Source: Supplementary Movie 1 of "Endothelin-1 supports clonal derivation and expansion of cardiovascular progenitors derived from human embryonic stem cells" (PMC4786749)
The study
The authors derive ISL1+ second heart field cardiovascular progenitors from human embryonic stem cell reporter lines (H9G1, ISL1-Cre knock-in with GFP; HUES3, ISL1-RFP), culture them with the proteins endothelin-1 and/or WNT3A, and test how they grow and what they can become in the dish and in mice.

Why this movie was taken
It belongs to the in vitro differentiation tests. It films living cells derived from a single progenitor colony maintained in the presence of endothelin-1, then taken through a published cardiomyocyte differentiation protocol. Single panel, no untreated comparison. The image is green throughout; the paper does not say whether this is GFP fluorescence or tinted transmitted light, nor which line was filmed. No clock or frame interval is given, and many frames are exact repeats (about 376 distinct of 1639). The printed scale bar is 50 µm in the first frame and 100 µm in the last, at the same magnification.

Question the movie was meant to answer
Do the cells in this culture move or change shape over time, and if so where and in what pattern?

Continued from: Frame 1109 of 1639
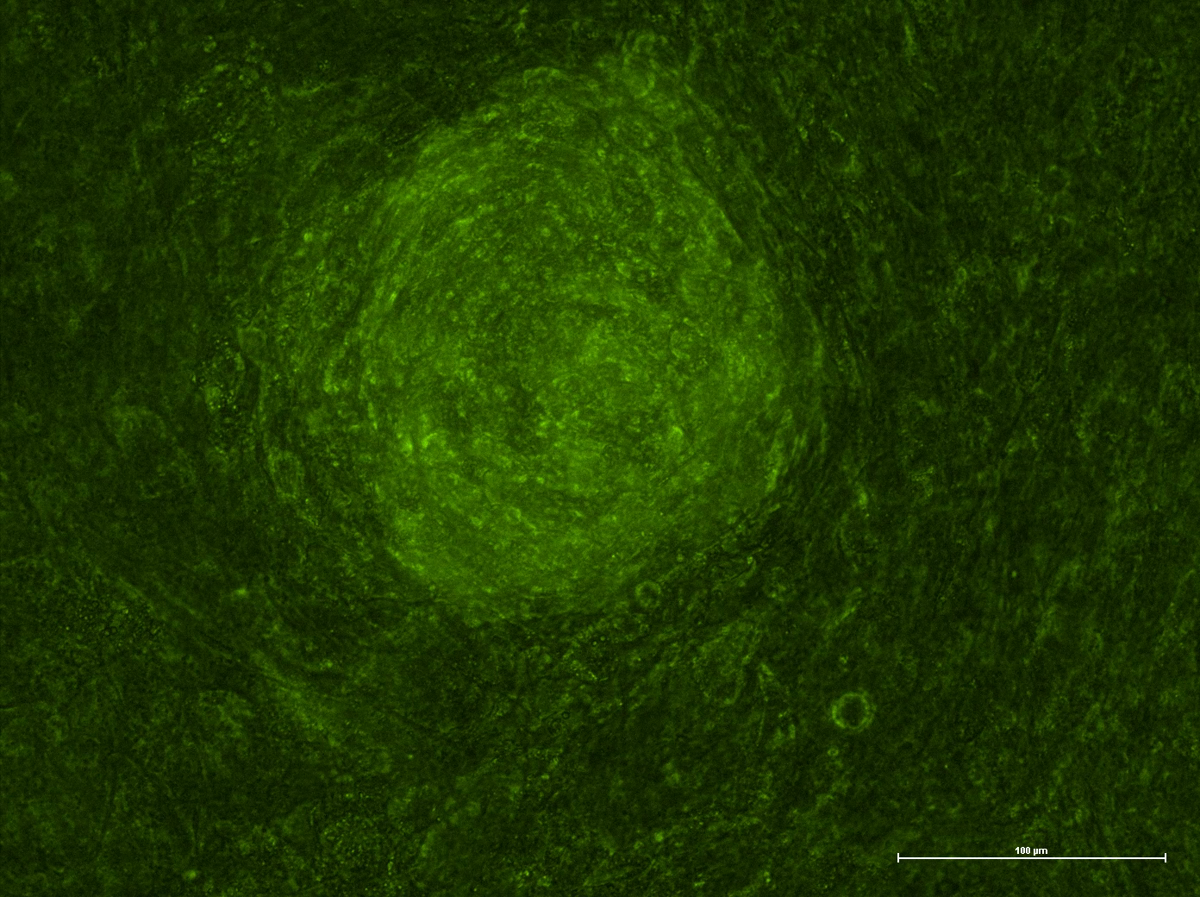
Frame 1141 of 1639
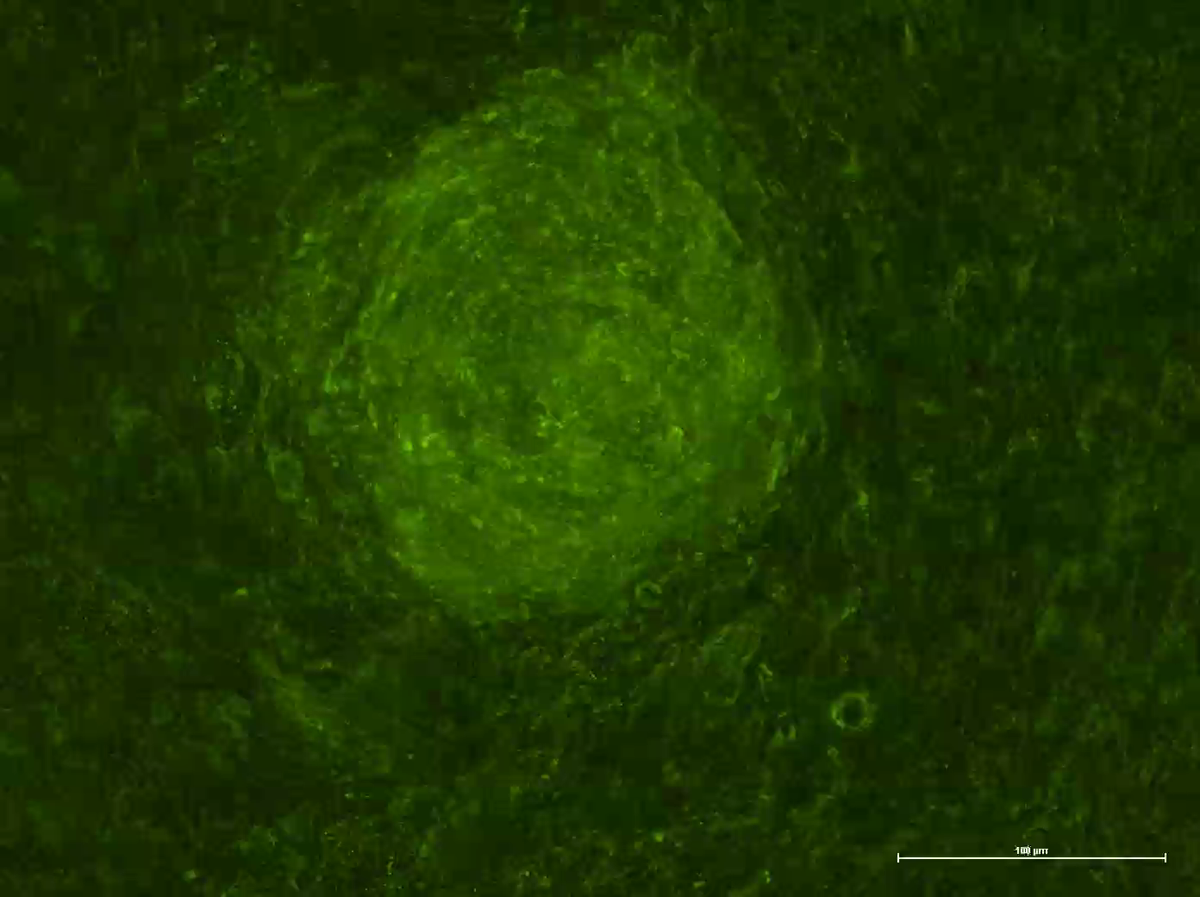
The mound rests between beats. The last few percent of relaxation fade out, and neither the margin beside the ring-shaped body nor the opposite one moves inward. The compression blurs at both ends hide no lasting displacement.

Immature human stem-cell-derived cardiomyocytes usually beat without pacing: their weak inward-rectifier potassium current lets the resting membrane drift toward threshold, helped by pacemaker current and calcium release. That mechanism probably underlies the spontaneous beats seen here, although external pacing is not excluded by the description of the movie. The varied pauses so far would be odd for steady pacing. They could reflect unstable pacemaker cells, or excitation that sometimes fails to spread into the mound.

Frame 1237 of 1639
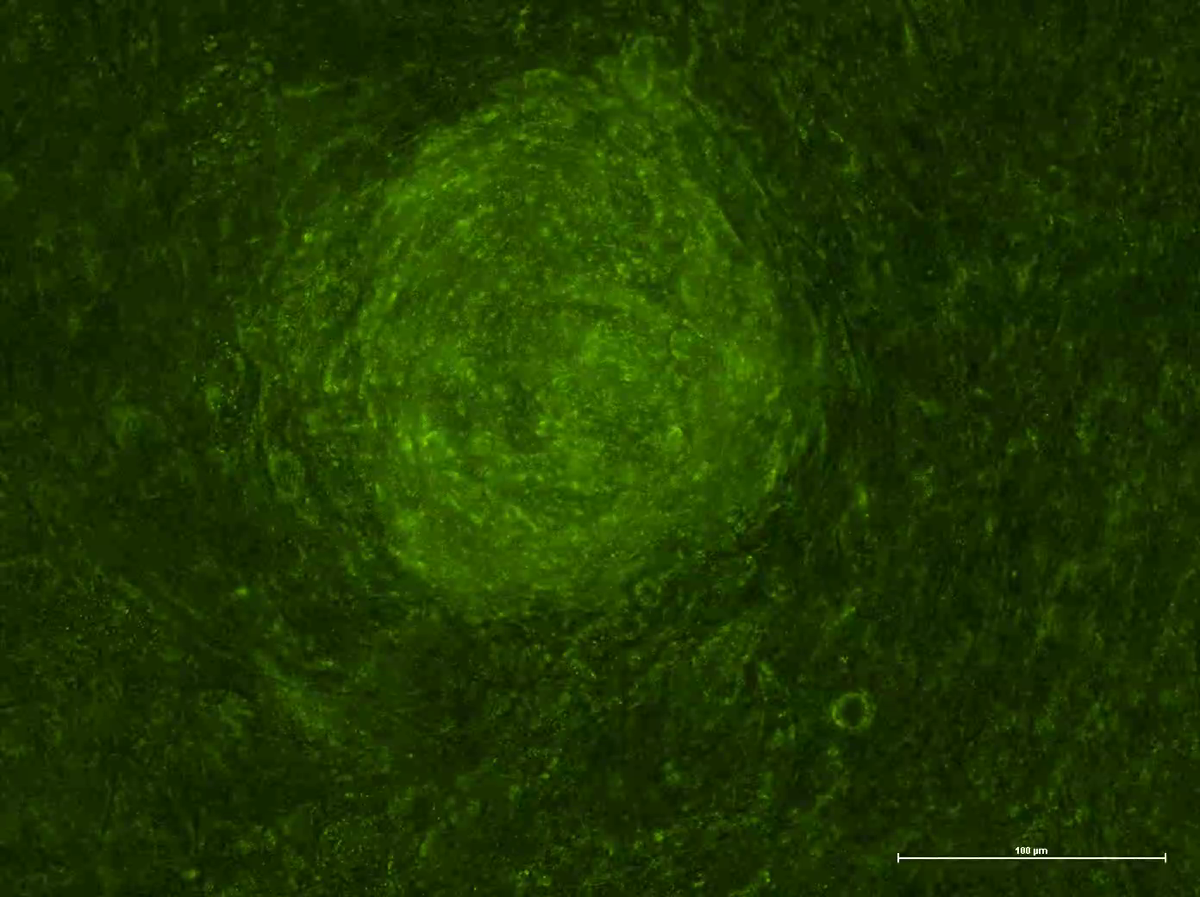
The mound finishes its long rest and begins a sixth beat. It stays at resting length until about frame 1210, then shortens quickly and is more than half-way into the contraction at the end. The onset follows the fifth by about 265 frames, another long interval. The two opposite margins again converge while the far sheet stays still, so the same cells are probably driving the movement.

Cells outside the rim look sharper at the end but keep their course; they are being pulled, not newly aligned. Endothelin-1 acting through Gq-coupled receptors can raise calcium and contractile force in cardiomyocytes and smooth muscle, but whether any remained during differentiation or filming is not stated. With no untreated culture beside this one, neither the strength nor the rhythm of these beats can be credited to it.

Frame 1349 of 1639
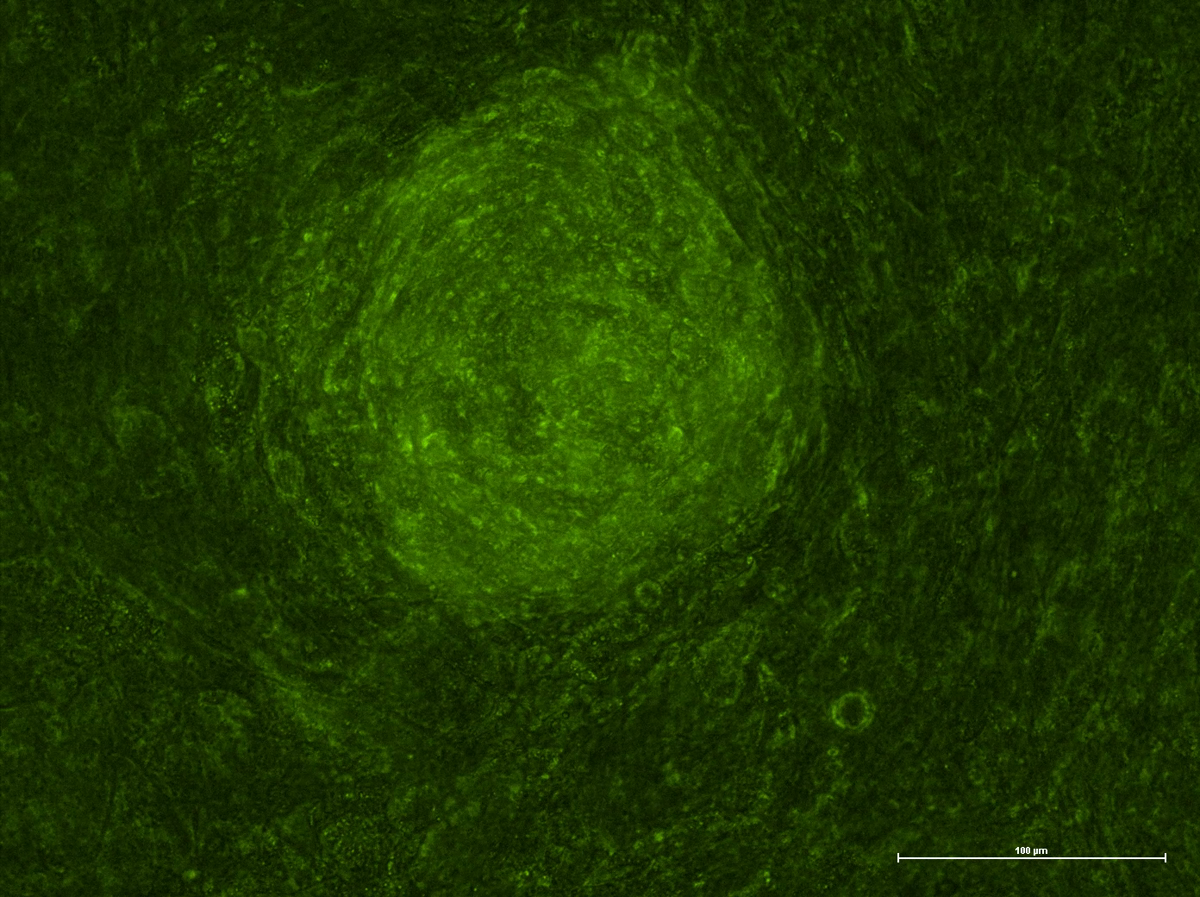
The sixth contraction peaks at about frame 1255 and the mound then relaxes, half-way by about frame 1308 and with only about a seventh of the contraction left at the end. Both sides move apart again, and the landmarks regain nearly their resting spacing.

The amplitude is modest. The most mobile margin moves about 1.4 µm, and the mound shortens by at most about 1–1.5% across its width, well below the 5% or more that lightly loaded cardiomyocytes might manage. Attachment to the dish, stretch of passive neighbours, or a minority of contracting cells could each explain that. The movement is also uneven: the side near the ring-shaped body and the opposite margin move most, while the remaining side barely moves. That side may hold fewer contractile cells or be tethered more firmly; staining would be needed to decide.

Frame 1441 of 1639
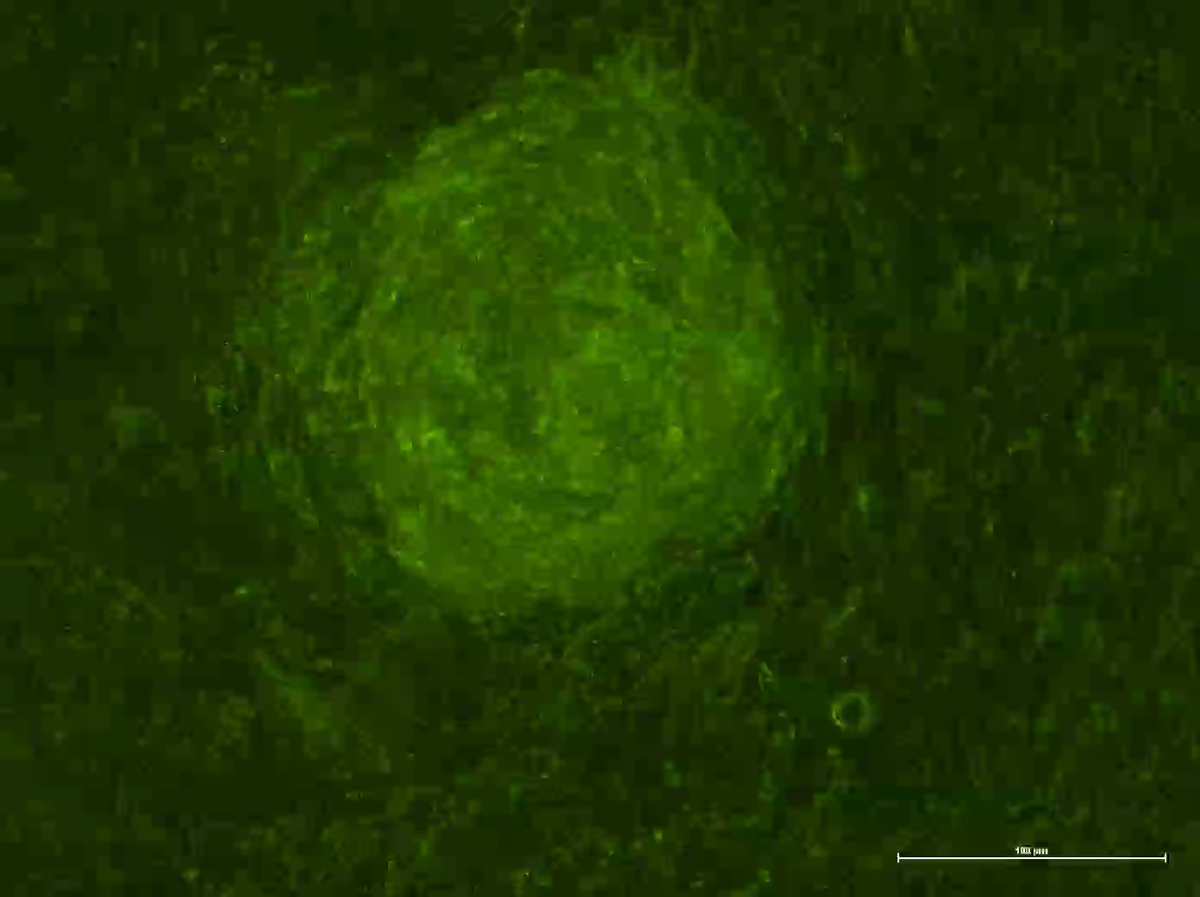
The mound beats a seventh time after only a short rest. Shortening starts near frame 1375, about 155 frames after the sixth onset, peaks near frame 1423, and most of it is still held at the end. Relaxation from the sixth beat was not complete: the contraction starts with about an eighth of the previous shortening remaining, and so covers a slightly smaller distance to reach the same contracted length.

The pattern is unchanged, with opposite margins drawn toward the middle and the distant sheet still. Because cells keep their volume, shortening cells should also thicken, which may contribute to the cleft fading and sharpening, but texture in the sheet fluctuates too, so that cannot be read as contraction by itself. The sideways displacement of the margins is the firmer evidence. The loss of outlines at the end is compression.

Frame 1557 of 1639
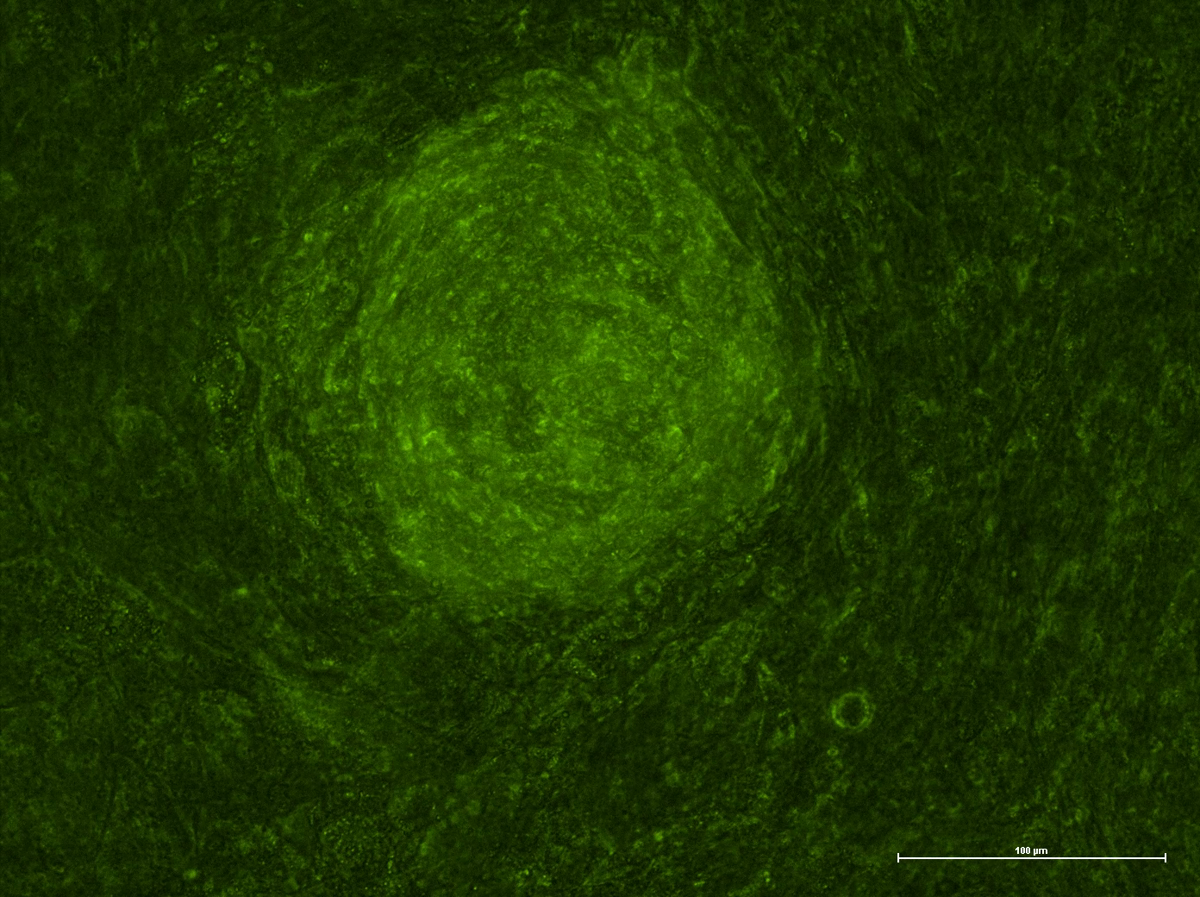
The mound relaxes from the seventh beat and then contracts for an eighth time. Relaxation is cut short with nearly a fifth of the shortening left when the next beat starts near frame 1518, about 143 frames after the last onset and the shortest interval so far. The mound is at about its shortest as this stretch ends.

Each beat lasts about 70–80 frames at half height whether the interval is short or long. The contractile event is thus stereotyped while the pauses vary, which places the irregularity in the pacemaker or in the spread of excitation, and not in the contraction itself. Intervals fall near 150 or near 265 frames, a ratio too far below two for simple skipped beats. Beating clusters from human embryonic stem cells were much steadier in another study, with interval variation of about 2% (PMC6773847), against about 30% here. Cause and cell identity remain unproven.

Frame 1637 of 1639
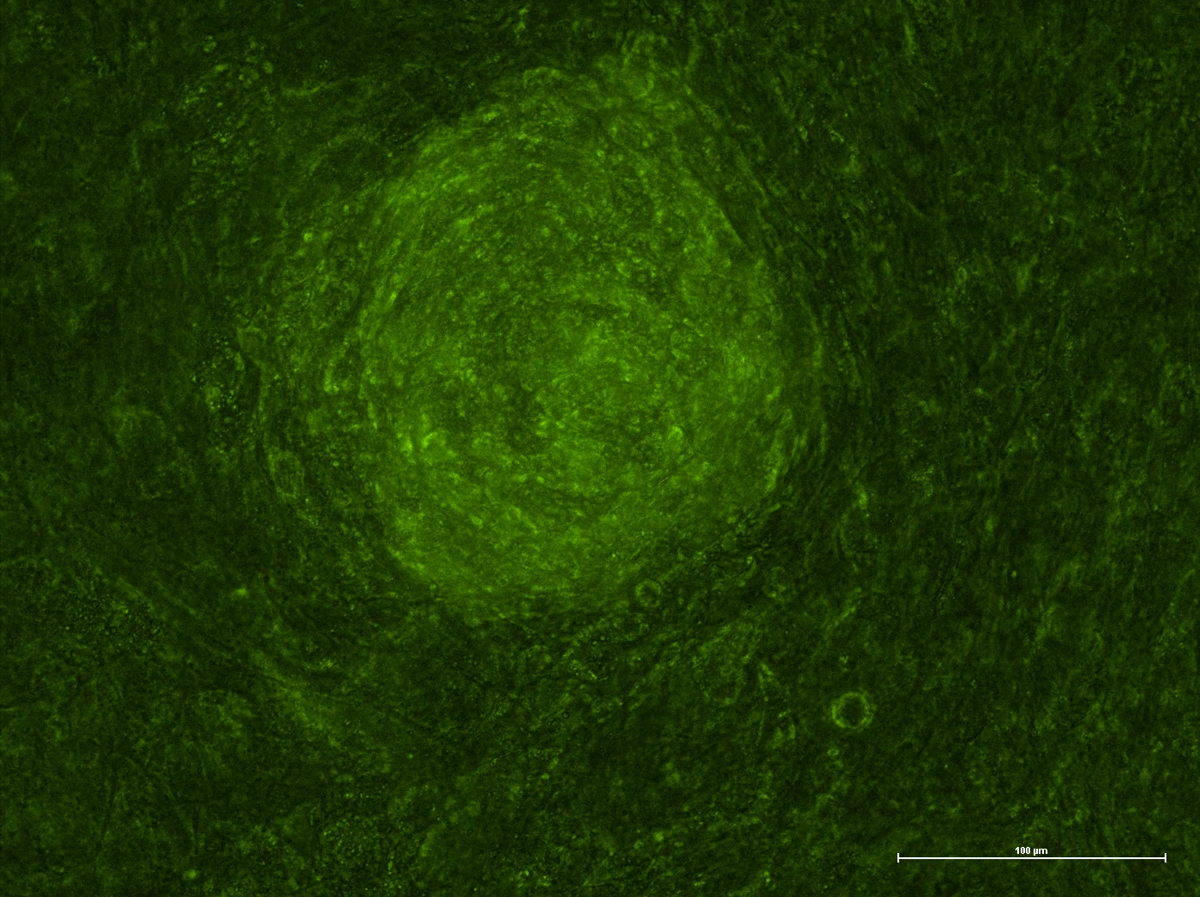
The movie ends as the mound relaxes from its eighth beat, half-way by about frame 1606 and with about a quarter of the shortening still left at the end. The margins slide outward together, and the cleft, granular cells and marginal ring-shaped body move with them; the distant sheet does not.

Across the movie the mound therefore behaves as coupled contractile tissue held in a stable architecture: it shortens, springs back and shortens again, without crawling, rotation or neighbour exchange. Spontaneous cardiomyocytes are the most likely source, given the protocol and the repeated synchronous beats with quick shortening and slower relaxation. Phasic smooth muscle is less likely but not excluded, because the real duration of each beat is unknown and no marker is shown. Timed imaging with a calcium or voltage reporter, followed by troponin T and smooth-muscle myosin staining, would settle it.

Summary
Cells descended from one ISL1+ progenitor colony form a compact mound, roughly 170 by 200 µm, within a confluent sheet. The mound beats. It shortens eight times, starting near frames 111, 385, 548, 705, 955, 1215, 1375 and 1518, and frames 1–60 show the relaxation of an earlier contraction. In each beat, the margin beside the small ring-shaped body moves inward by about 1.4 µm and the opposite margin by about 1 µm, so the mound shortens by about 1–1.5% along that axis. It then returns to the same resting shape.

The mound's area shrinks by about 1% while the sheet just outside expands slightly. Contractile cells inside the mound therefore probably pull on passive neighbours through junctions and adhesions. Both sides move together, which fits excitation shared through gap junctions. Shortening is quicker than relaxation, as expected if calcium is released fast and cleared more slowly, though no calcium signal is recorded.

No cells visibly exchanged neighbours, circulated around the rim or divided. The repeated loss of cell outlines is compression, not beating. The smooth early dimming removes a similar amount of brightness from mound and sheet, so it is probably background or exposure.

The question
Yes. The cells move and change shape, rhythmically and reversibly. The motion is concentrated in the mound, on the side by the marginal ring-shaped body and on the opposite margin with its adjoining flank, and it converges toward the middle. The remaining side barely moves. Displacement spreads into the adjacent sheet, fades with distance, and is almost absent (about 0.02 µm) in the far sheet. Resting positions drift by only about 0.1 µm, so crawling is not evident.

The opposing directions, still sheet and matching shape of all eight beats rule out drift of the dish. The motion is only one to two micrometres and easily missed when single frames are compared by eye, especially at similar phases.

Beating supports functional cardiomyocytes but does not prove identity. No marker is shown, and there is no untreated culture, so endothelin-1's effect cannot be judged. Without a frame interval, beat rate cannot be given.

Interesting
1. The rhythm is irregular. Intervals are near 150 or near 265 frames, varying by about 30%, against about 2% in beating clusters from human embryonic stem cells (PMC6773847). Each beat still lasts 70–80 frames at half height. I am confident of the pattern, not its cause: unstable pacemaker cells or unreliable conduction could both produce it. Voltage imaging, with and without steady pacing, would separate them.

2. Each contraction fills much of the cycle, about 37% at half height. Single human embryonic stem-cell cardiomyocytes contracted for about 0.19 s at roughly one beat per second (PMC3356329), or about 20%. If the file were real time at 30 frames per second, each contraction here would last about 2.5 s, which is slow; the footage may instead be slowed. A timed recording with a calcium reporter, then troponin T and smooth-muscle myosin staining, would test whether slow cardiomyocytes or smooth muscle are involved.

3. One side of the mound barely moves although it looks similar. It may lack cardiomyocytes or be held more firmly. My confidence in the difference is high, in its cause low. Mapping troponin T onto the motion, with traction-force measurements, would decide.

